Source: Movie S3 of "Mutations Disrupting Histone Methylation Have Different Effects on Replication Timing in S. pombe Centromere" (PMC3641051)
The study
The authors use live imaging and molecular assays in Schizosaccharomyces pombe to ask how heterochromatin proteins behave at the centromere through the cell cycle, and how mutants lacking them affect replication timing there.

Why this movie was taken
It is one of three movies, each following a different tagged protein relative to the spindle pole body. Living, asynchronously growing cells (strain FY5911) express Chp1-GFP (green by its tag), a chromodomain protein that binds methylated histone H3K9, and Sad1-DsRed (apparently shown in magenta), a spindle pole body marker lying next to the centromeres. Sad1 duplication is used to mark the start of mitosis. Fluorescence is a maximum-intensity projection of ten deconvolved z-sections 0.4 µm apart, over a brightfield view showing cell outlines. Single panel, 30°C, one frame every 3 min, 30 frames, about 87 min by the printed clock. Scale bar 15 µm. The field of view is displaced between the first and last frames.

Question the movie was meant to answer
Where is the Chp1 signal relative to the spindle pole body as cells pass through mitosis and division, and does this change over time?

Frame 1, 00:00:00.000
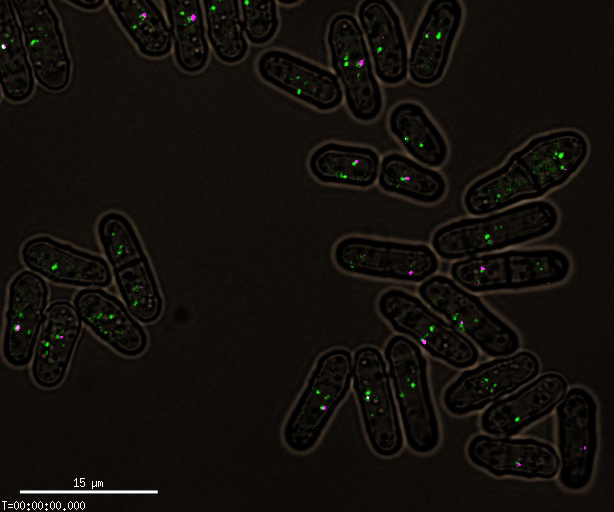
Fission yeast packages its centromere-flanking repeats, telomeres and silent mating-type locus as heterochromatin carrying methylated H3K9. Chp1 binds that mark through its chromodomain and, as known from other work, belongs to the RITS complex, which couples RNAi to renewed methylation. In interphase the three chromosomes' centromeres cluster beneath the spindle pole body, so Chp1 beside Sad1 most likely reports centromeric heterochromatin, while foci farther away are probably telomeres or other silent loci. At mitosis the spindle pole body duplicates, its copies separate, and the centromeres leave it and then return with the poles. H3S10 phosphorylation is known to weaken chromodomain binding at this stage. S phase in this yeast comes around septation, so the heterochromatin must be rebuilt soon after division. The movie asks whether Chp1 stays with the centromere throughout.

The culture is asynchronous. Most cells are unseptated rods, probably largely in G2, with Chp1 concentrated in one to a few foci, often one touching or overlapping Sad1. Several cells have a septum, so they have finished nuclear division; one has Sad1 in each half and only faint Chp1 foci nearby, though a single frame cannot show whether Chp1 has been lost. One misshapen septated cell carries more dispersed Chp1 and looks atypical.

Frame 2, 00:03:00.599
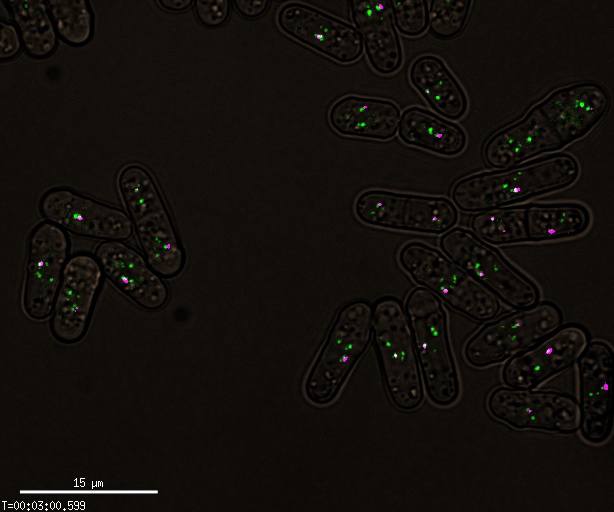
No cell visibly enters mitosis in these three minutes, but the link between Chp1 and the spindle pole body is clearer. Many rods that seemed to lack Sad1 now show it touching or overlapping a Chp1 focus, including the long rod beside the misshapen cell. Spindle pole bodies would not all appear together in asynchronous cells, so this is better explained by a shift in focus. The overlap fits interphase centromeres clustered under the pole, while the other Chp1 foci stay apart, as expected for telomeres or other silent loci.

The septated cell noted earlier now has Sad1 clearly in both halves, with Chp1 foci beside each but still weaker than in most unseptated rods. Seeing this again despite the better focus makes low Chp1 after mitosis more plausible, perhaps while heterochromatin is being rebuilt. The misshapen cell's smaller half now has discrete Chp1 foci, so its earlier dispersed look was probably partly a focus effect.

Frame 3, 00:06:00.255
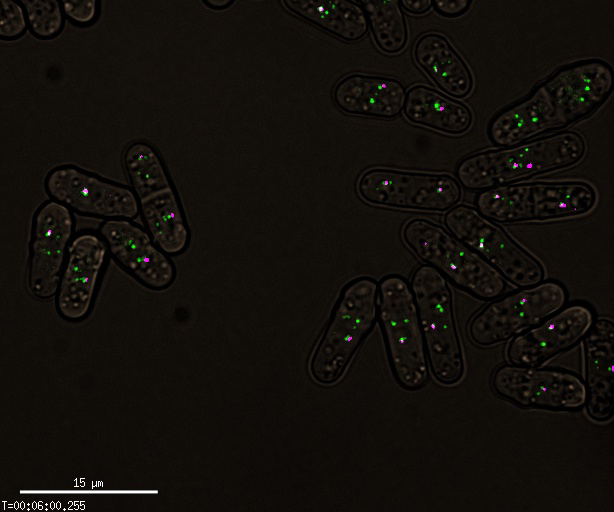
The long rod beside the misshapen cell enters mitosis. Its single Sad1 body, which overlapped a bright Chp1 focus three minutes ago, is now two bodies about 1.5 µm apart, the distance expected of a short early spindle. Chp1 does not divide evenly with them: a small, weaker focus touches one pole, the other pole has almost none, and the remaining foci are small and scattered nearby. This fits centromeres detaching from the poles to be captured by spindle microtubules, probably with some Chp1 released as H3S10 phosphorylation weakens its binding. One time point cannot separate movement from loss.

The binucleate cells whose poles are already far apart show Chp1 touching or overlapping Sad1 in both halves, so the pole association is present again after nuclear division. The faint distant Sad1 spot in a neighbouring rod is probably not a second pole, since the main Sad1 body there remains single and overlaps Chp1.

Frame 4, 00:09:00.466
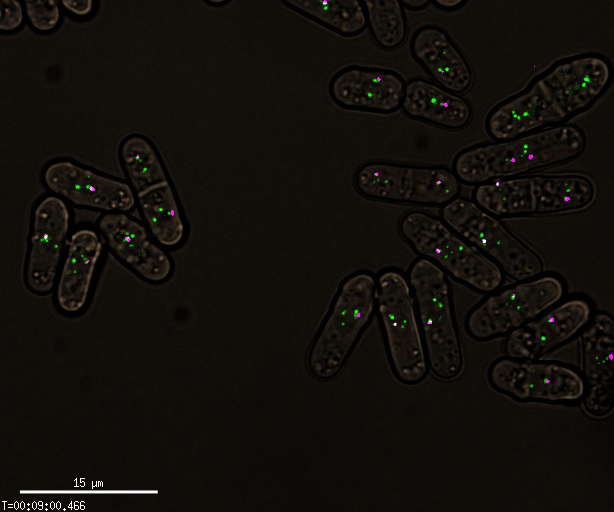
The mitotic rod beside the misshapen cell is still on a short spindle: its two Sad1 poles are now about 2 µm apart instead of 1.5 µm. That slow gain over three minutes fits the stage before anaphase B, when chromosomes are being captured and aligned. Chp1 has largely left the poles. The focus that touched one pole is now only a faint spot beside it, and the two brightest foci lie about 1 µm off the spindle line, so they are more likely telomeres or other silent loci than centromeres under tension. Centromeric Chp1 is therefore probably reduced, not merely moved, though weak signal could be missed.

The binucleate cell next to it shows more clearly the septum that was already faintly present in the first frames. Chp1 overlaps Sad1 in both halves, with small foci farther away. This cell therefore shows the pole association present in a septated cell, but cannot show whether it returned before or after the septum formed. The faint extra Sad1 spot in the rod below has gone, confirming that this cell has not entered mitosis.

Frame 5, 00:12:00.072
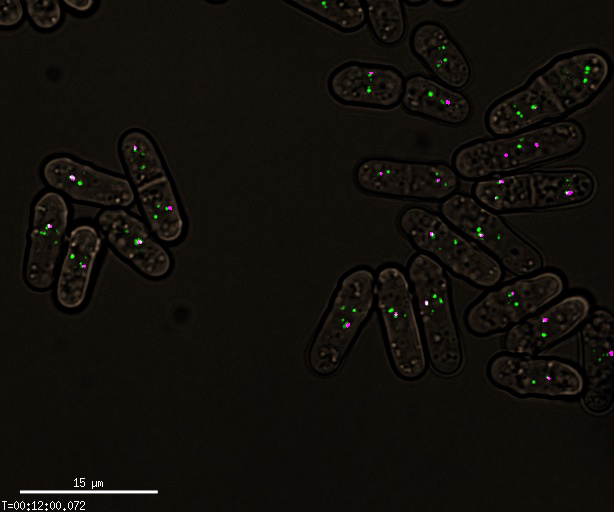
The mitotic rod beside the misshapen cell is lengthening its spindle faster: its Sad1 poles are now about 3.5 µm apart, a gain of roughly 1.5 µm, against about 0.5 µm over the previous interval. That fits the end of the slow alignment stage and perhaps the onset of anaphase B, though a three-minute step cannot place the transition. Both poles now lack visible Chp1. What remains is one bright focus between them, within about half a micron of the spindle axis, and a fainter one beyond it. The earlier note's case against centromeric identity is therefore weaker: the bright focus could be centromeres near the spindle middle, or lagging telomeric heterochromatin.

No other rod separates its poles, and most unseptated cells keep Chp1 on or near Sad1. In the two septated cells nearby, Chp1 foci overlap Sad1 or sit within about 1 µm of it, with proximity varying between frames, so post-mitotic association looks present but not strictly fixed.

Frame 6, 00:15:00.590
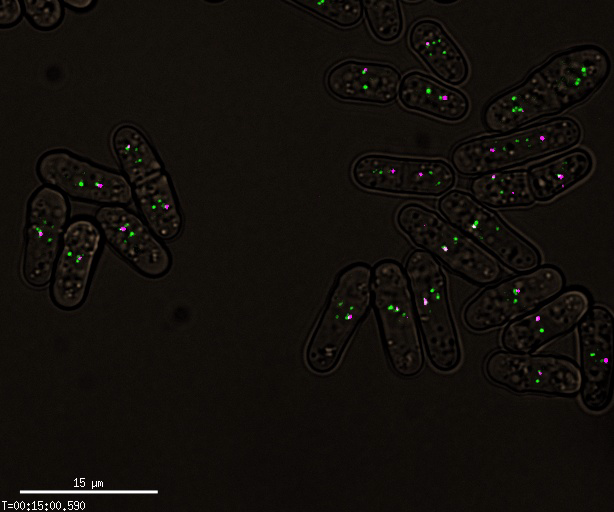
The mitotic rod beside the misshapen cell is now in anaphase B: its Sad1 poles have moved from about 3.5 to 5.5 µm apart, the fastest gain so far, as the spindle elongates to separate the chromosomes. Chp1 is reduced to several dim foci strung between the poles, none touching Sad1. In fission yeast, centromeres normally reach the poles by this stage, and in the study's companion movie the centromere protein Cnp1 sits at the poles as spindles lengthen. The foci here are therefore probably trailing telomeric or other heterochromatin, while centromeric Chp1 remains low.

In the faintly septated cell, the two Sad1 bodies have moved toward the septum, from about 6 to 3 µm apart, probably as microtubules reposition the daughter nuclei. Chp1, which overlapped Sad1 in both halves three minutes ago, now lies over 1 µm behind each, so contact in the new nuclei is not yet fixed. Its older septated neighbour, now hinging apart, keeps overlap in both halves. In one interphase rod, Sad1 and its overlapping Chp1 shifted together, supporting a physical centromere–pole link.

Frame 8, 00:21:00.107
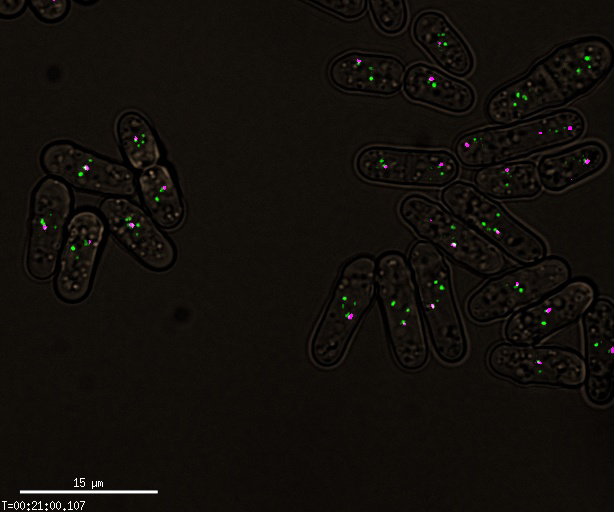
The mitotic rod beside the misshapen cell completes most of anaphase B: its Sad1 poles move from 5.5 to about 11.5 µm apart at a steady rate near 1 µm per minute, carrying the daughter chromosome sets almost to the cell tips. Chp1 is now split into two dim groups, the clearer foci trailing each pole by roughly 1 µm or more, with at most faint traces nearer the poles. Centromeres should lead at the poles, so the clear foci are probably telomeres or other loci, with centromeric Chp1 still low. A small inner Sad1 spot appears by minute 18 and is unlikely to be a third pole.

In the faintly septated cell, whose septum is now clearer, the Sad1 bodies swing back from 3 to 6 µm apart. By minute 18 Chp1 again meets Sad1 in both halves, and by minute 21 it still overlaps in one half while only weak Chp1 touches Sad1 in the other. The separation at minute 15 was therefore brief, and association after division fluctuates. In the separate cluster, the septated pair is splitting into two daughters, each with Chp1 near Sad1.

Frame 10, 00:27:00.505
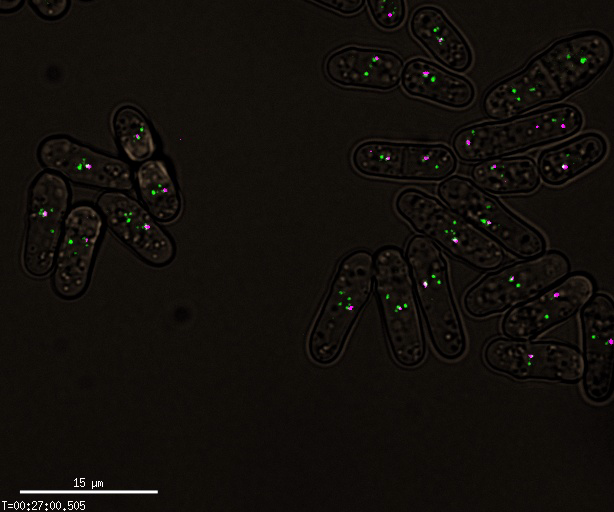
The mitotic rod beside the misshapen cell finishes spindle elongation and its poles begin to fall back. Its Sad1 bodies reach about 12.5 µm apart by minute 24, then stand about 10.5 µm apart at minute 27. That reversal probably marks spindle disassembly, with the daughter nuclei drifting inward. Faint Chp1 now overlaps one pole for the first time since early mitosis, while the clearer foci stay about 1 µm from both. No septum is visible yet. The small inner Sad1 spot has persisted, so it is not simple noise, but its identity remains unclear.

In the septated cell next to it, the Sad1 bodies move back toward the septum, to roughly 4 µm apart, and both halves now show Chp1 at Sad1, although one retains a brighter focus 1.5 µm away. The recently divided pair also has compact Chp1 at or touching Sad1. Together these cells suggest that centromeric Chp1 is low through spindle elongation and begins to recover afterwards, somewhere between spindle breakdown and septation.

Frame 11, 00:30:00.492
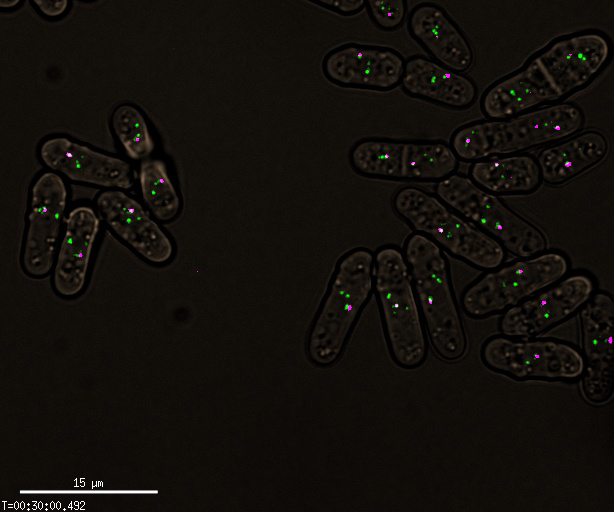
The former mitotic rod beside the misshapen cell begins restoring Chp1 at its poles. Its Sad1 bodies drift inward again, from about 10.5 to just under 10 µm apart, consistent with daughter nuclei relaxing after spindle breakdown. A dim Chp1 focus now overlaps each pole, about six minutes after maximal spindle length, while other weak foci remain about 1 µm away. No septum is visible, so recovery may start shortly before septation shows, though the signal is faint and covers one time point.

In the septated neighbour, the Sad1 bodies close to about 3 µm across a sharper septum. Chp1 touches or overlaps Sad1 in both halves; in one the overlap is dimmer, with clearer foci trailing 1.5–2 µm behind.

In several unseptated rods, Sad1 moves about 2 µm and overlapping or touching Chp1 travels with it. Microtubule forces on the nuclear envelope probably drive these shifts, and the shared movement strengthens the case for an interphase centromere–pole link.

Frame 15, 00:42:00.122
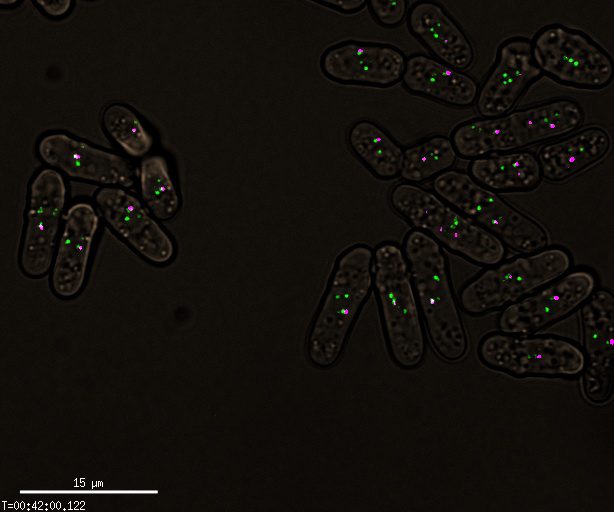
A second rod, beneath the newly divided pair, enters mitosis and repeats the early sequence. Its single Sad1 body overlaps bright Chp1 until minute 36; at minute 39 two bodies stand about 1.2 µm apart with a Chp1 focus between them, and by minute 42 they are about 1.7 µm apart with little Chp1 there, while clearer foci persist more than 1 µm away. Chp1 at the poles therefore falls within minutes of pole separation, supporting centromere release combined with weakened chromatin binding.

In the first mitotic rod, the daughter nuclei continue inward: Sad1 poles close from about 10 to 6 µm, and a faint septum line can be made out by minute 42. The dim Chp1 seen at both poles at minute 30 loosens, staying close to one pole while drifting to nearly 1 µm from the other, and then touches both again at minute 42. Recovery is under way but still weak.

The septated neighbour and the misshapen cell both split into hinged daughters. In the neighbour's, Chp1 touches Sad1 in one; in the other only a dim trace remains there and the brighter focus lies about 1 µm away, so the restored association still fluctuates.

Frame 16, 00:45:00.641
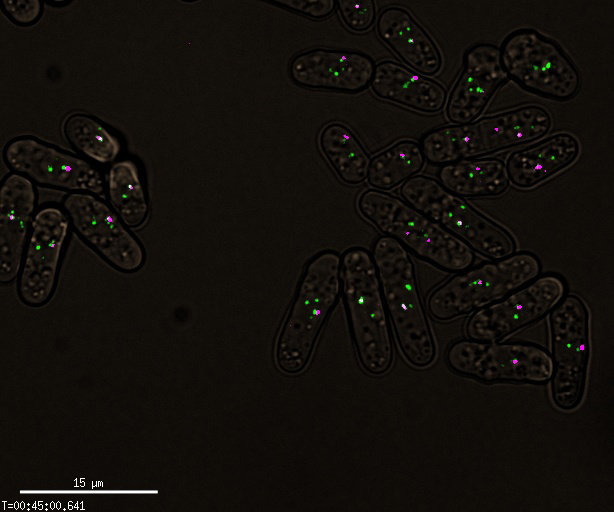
The second mitotic rod is still in the slow, pre-anaphase part of mitosis, when kinetochores are captured and aligned. Its Sad1 poles move only from about 1.7 to 2.3 µm apart, much as the first rod's did early on. Neither pole carries clear Chp1; the main focus lies about 1 µm off one pole. The same early loss of polar Chp1 in two cells makes reduced binding at released centromeres more likely, although displaced centromeres could still contribute.

In the first rod, the inward drift of the poles nearly stops at just under 6 µm. Chp1 now overlaps Sad1 in both halves, a little brighter than three minutes ago, while other foci stay about 1 µm or more away. Centromeric Chp1 is probably being rebuilt as the septum forms.

In the separate cluster, both daughters of the earlier division have Chp1 overlapping Sad1. In the long rod beside them, Sad1 shifts about 2.5 µm along the cell while its adjoining Chp1 focus keeps contact, again consistent with interphase centromere–pole attachment.

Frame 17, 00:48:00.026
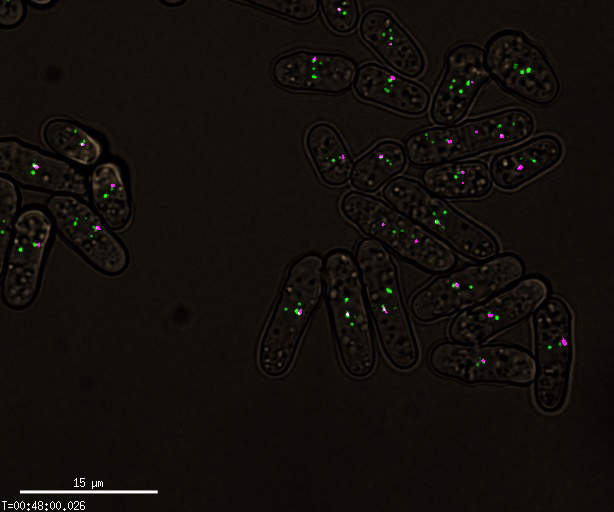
The second mitotic rod leaves the slow alignment phase and begins faster spindle elongation, probably anaphase B. Its Sad1 poles move from about 2.3 to 4 µm apart, close to the speed-up seen in the first rod. The brighter Chp1 focus beside its spindle is gone, leaving three dim foci strung between the poles, one a little over half a micron from a pole but none overlapping it. This resembles the first rod's early anaphase: probably trailing heterochromatin, with centromeric Chp1 low.

In the first rod, the poles hold at just under 6 µm. A Chp1 focus touches Sad1 in one half and a dim one overlaps it in the other, so the polar association is kept for a third frame, 24 minutes after maximal pole separation, although the brighter foci remain over 1 µm away.

The older septated pair's daughters differ: Chp1 lies within about half a micron of the main Sad1 body in one, while in the other only dim Chp1 meets Sad1 and the clearer foci stay apart. The small extra Sad1 spot in the first has been seen on and off since the start, so it is unlikely to be a duplicated pole.

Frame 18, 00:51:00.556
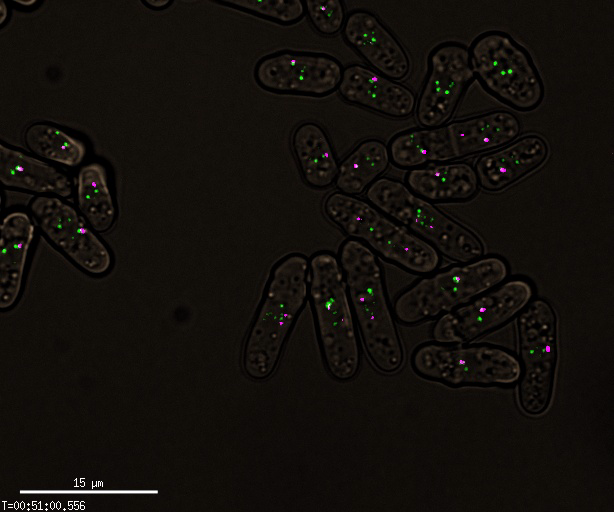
Three more rods enter mitosis within this interval: the one lying against the second mitotic rod and the outer two of the fan of three. Each had a single Sad1 body overlapping Chp1, and now has two, about 1-2.3 µm apart. Their polar Chp1 gives way to small dispersed foci, although one rod keeps a bright focus about 1 µm off a pole. The fan's middle rod still has bright Chp1 on Sad1, so bleaching or focus is an unlikely cause. Centromere release plus weakened chromodomain binding explains it better, now in five cells.

The second mitotic rod continues anaphase B, its poles moving from about 4 to 6.2 µm apart. Its Chp1 resolves into two foci, each nearly 2 µm behind a pole, consistent with trailing heterochromatin segregating to each daughter.

The first rod's septum, faint for several minutes, is now plain. Chp1 touches Sad1 strongly in one half and overlaps it more dimly in the other, so recovery is two-sided but unequal. Its poles are again about 7 µm apart, so the daughter nuclei are still being moved.

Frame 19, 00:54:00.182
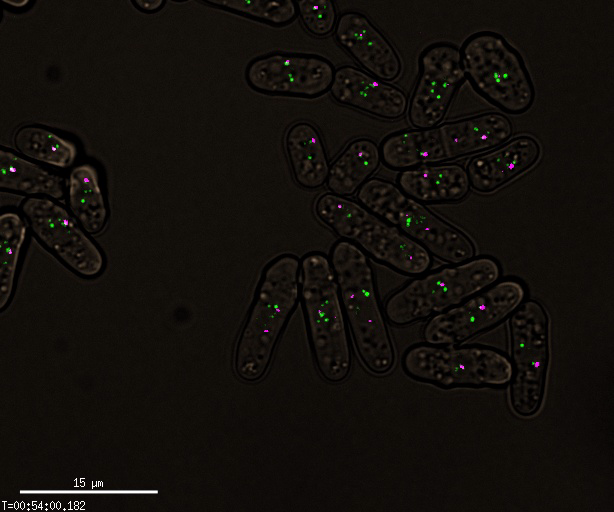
The second mitotic rod is in full anaphase B: its Sad1 poles move from about 6.2 to 9.6 µm apart, just over 1 µm per minute, matching the first rod. Its two Chp1 groups travel with the daughter chromosome sets but stay dim and about 1.5 µm behind the poles, again suggesting trailing heterochromatin, with little Chp1 at the centromeres.

The three newer mitotic rods extend short spindles, reaching roughly 2.6-3.3 µm. Brighter Chp1 foci persist off the poles in at least two, including the fan's outer rod nearest that anaphase cell, so Chp1 loss is selective rather than nucleus-wide.

The fan's middle rod has probably begun mitosis too. Its bright Chp1 patch on Sad1 breaks into several smaller foci as Sad1 dims and seems to split, although the faint spots leave the poles uncertain.

In the septated first rod, Chp1 stays at Sad1 in both halves, as a touching focus in one and a dimmer overlap in the other.

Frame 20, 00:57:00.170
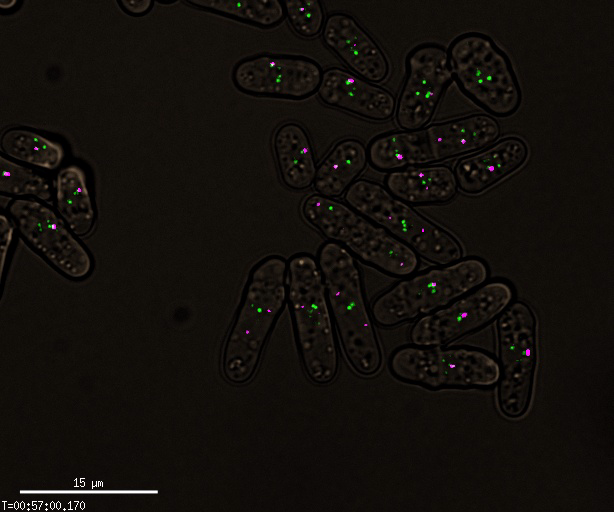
The four newer mitotic rods are nearing or passing anaphase onset, with Chp1-bound heterochromatin gathered near mid-spindle in three. Poles in the rod against the second mitotic rod move from about 2.7 to 3.8 µm apart, and those in the fan's outer rod nearest it from 3.3 to 4.6 µm; the other outer rod reaches about 3.3 µm. The middle rod, earlier uncertain, now shows two faint Sad1 poles about 2 µm apart, supporting mitotic entry. Chp1 is absent from their poles but compact between them, except in the slower outer rod, where its main focus lies off-axis. Mid-spindle foci could be aligned centromeres or unseparated telomeric heterochromatin, so "loss" at centromeres remains unproven.

The second rod's spindle slows, from 9.6 to 11.3 µm, as anaphase B approaches its maximum; clear Chp1 still trails each pole by about 1.5 µm.

In the septated first rod, Chp1 still meets Sad1 in both halves and has brightened most in one, consistent with gradual rebuilding that runs faster in one daughter nucleus.

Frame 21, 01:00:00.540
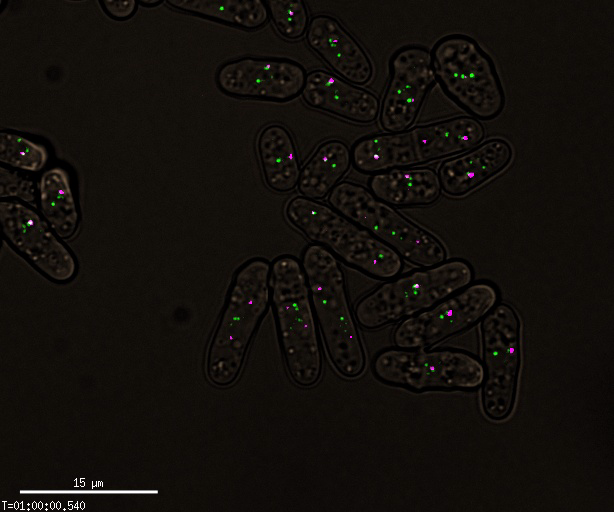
The second mitotic rod has probably dismantled its spindle. Its Sad1 poles fall back from about 11 to 8.5 µm apart, as in the first rod after maximal elongation. Chp1 now overlaps one pole but remains nearly 1 µm from the other. Centromeric Chp1 may be returning, although early contact in the first rod loosened for about ten minutes before it held.

Two newer mitotic rods enter anaphase B: poles reach about 6.3 µm apart in the rod beside it and 6.2 µm in the fan's nearest outer rod. Their mid-spindle Chp1 separates into foci strung along the spindle, about 1-2.8 µm from the poles. Centromeres should lead, so this favours trailing, probably telomeric, heterochromatin over aligned centromeres. The other outer rod, at 4.4 µm, now gathers Chp1 near mid-spindle, joining that earlier pattern; the middle rod still has a short spindle of about 2.7 µm.

In the septated first rod, the poles swing apart from about 7 to 10 µm, yet Chp1 keeps overlapping Sad1 strongly in one half and slightly in the other. Contact that survives such movement suggests a physical link has been restored.

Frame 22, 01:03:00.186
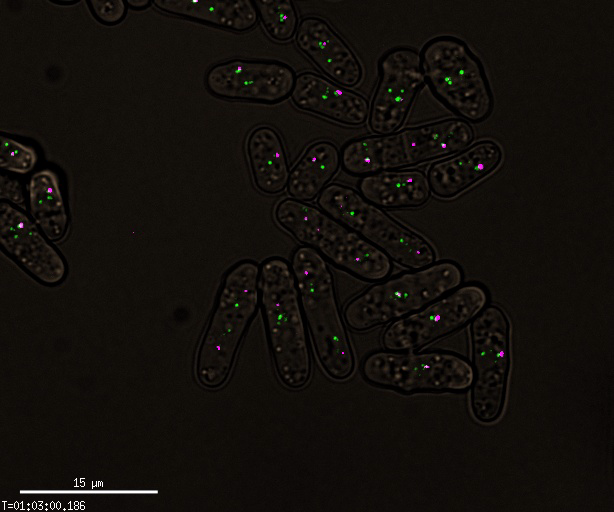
Three rods are now pulling their sister chromosome sets apart in anaphase B. Sad1 poles move from about 6.3 to 9.7 µm apart in both the rod against the second mitotic rod and the fan's nearest outer rod, just over 1 µm per minute, and from about 4.4 to 7 µm in the other outer rod. The mid-spindle Chp1 has separated into daughter groups, each still about 1.4–2.3 µm behind its pole. This again fits trailing, probably telomeric, heterochromatin, with little Chp1 at the leading centromeres. In the fan's middle rod Chp1 has compacted beside the one clear pole, but the second is too faint to measure.

In the second mitotic rod the poles fall back further, from about 8.5 to 7.2 µm, and Chp1 no longer clearly overlaps either, so the contact at minute 60 was not stable recovery. In the septated first rod, by contrast, Chp1 overlaps Sad1 in both halves, as it has since about minute 42 when the septum was forming. That supports stable recovery around septation in this cell.

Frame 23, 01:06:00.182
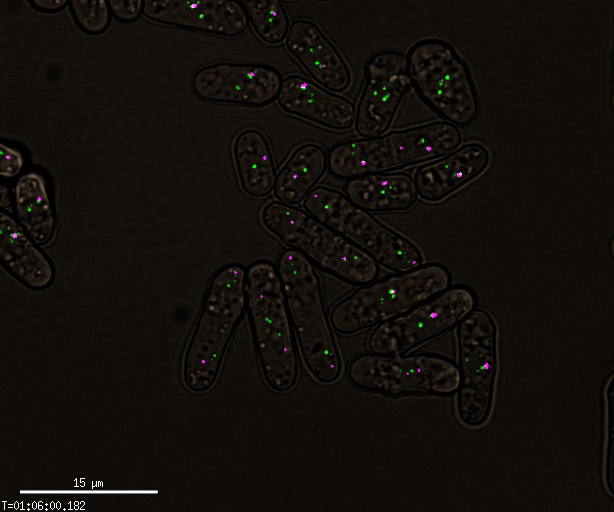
Anaphase B is finishing in two rods as two others move through earlier mitotic stages. Sad1 poles reach nearly 13 µm apart in the rod against the second mitotic rod and in the fan's nearest outer rod. The other outer rod reaches about 10.4 µm, and the middle rod, now with two resolvable poles, about 6.4 µm. Their clearer Chp1 foci still trail the poles by about 1.4–2.8 µm, as in the earlier anaphases.

Another rod, beneath the stacked pair beside the fan, probably enters mitosis: its single Sad1 body becomes two about 1.2 µm apart, with a small Chp1 focus between them.

The second mitotic rod's poles hold near 7 µm. Its clear Chp1 foci now lie about 1 µm on the tip-facing side of each, with a faint trace overlapping one pole. The poles probably lead as microtubules draw the nuclei inward, so Chp1 need not be nearer the cell middle.

In the septated first rod, Chp1 still overlaps Sad1 in both halves, somewhat more dimly than three minutes ago, so the association holds while its brightness varies.

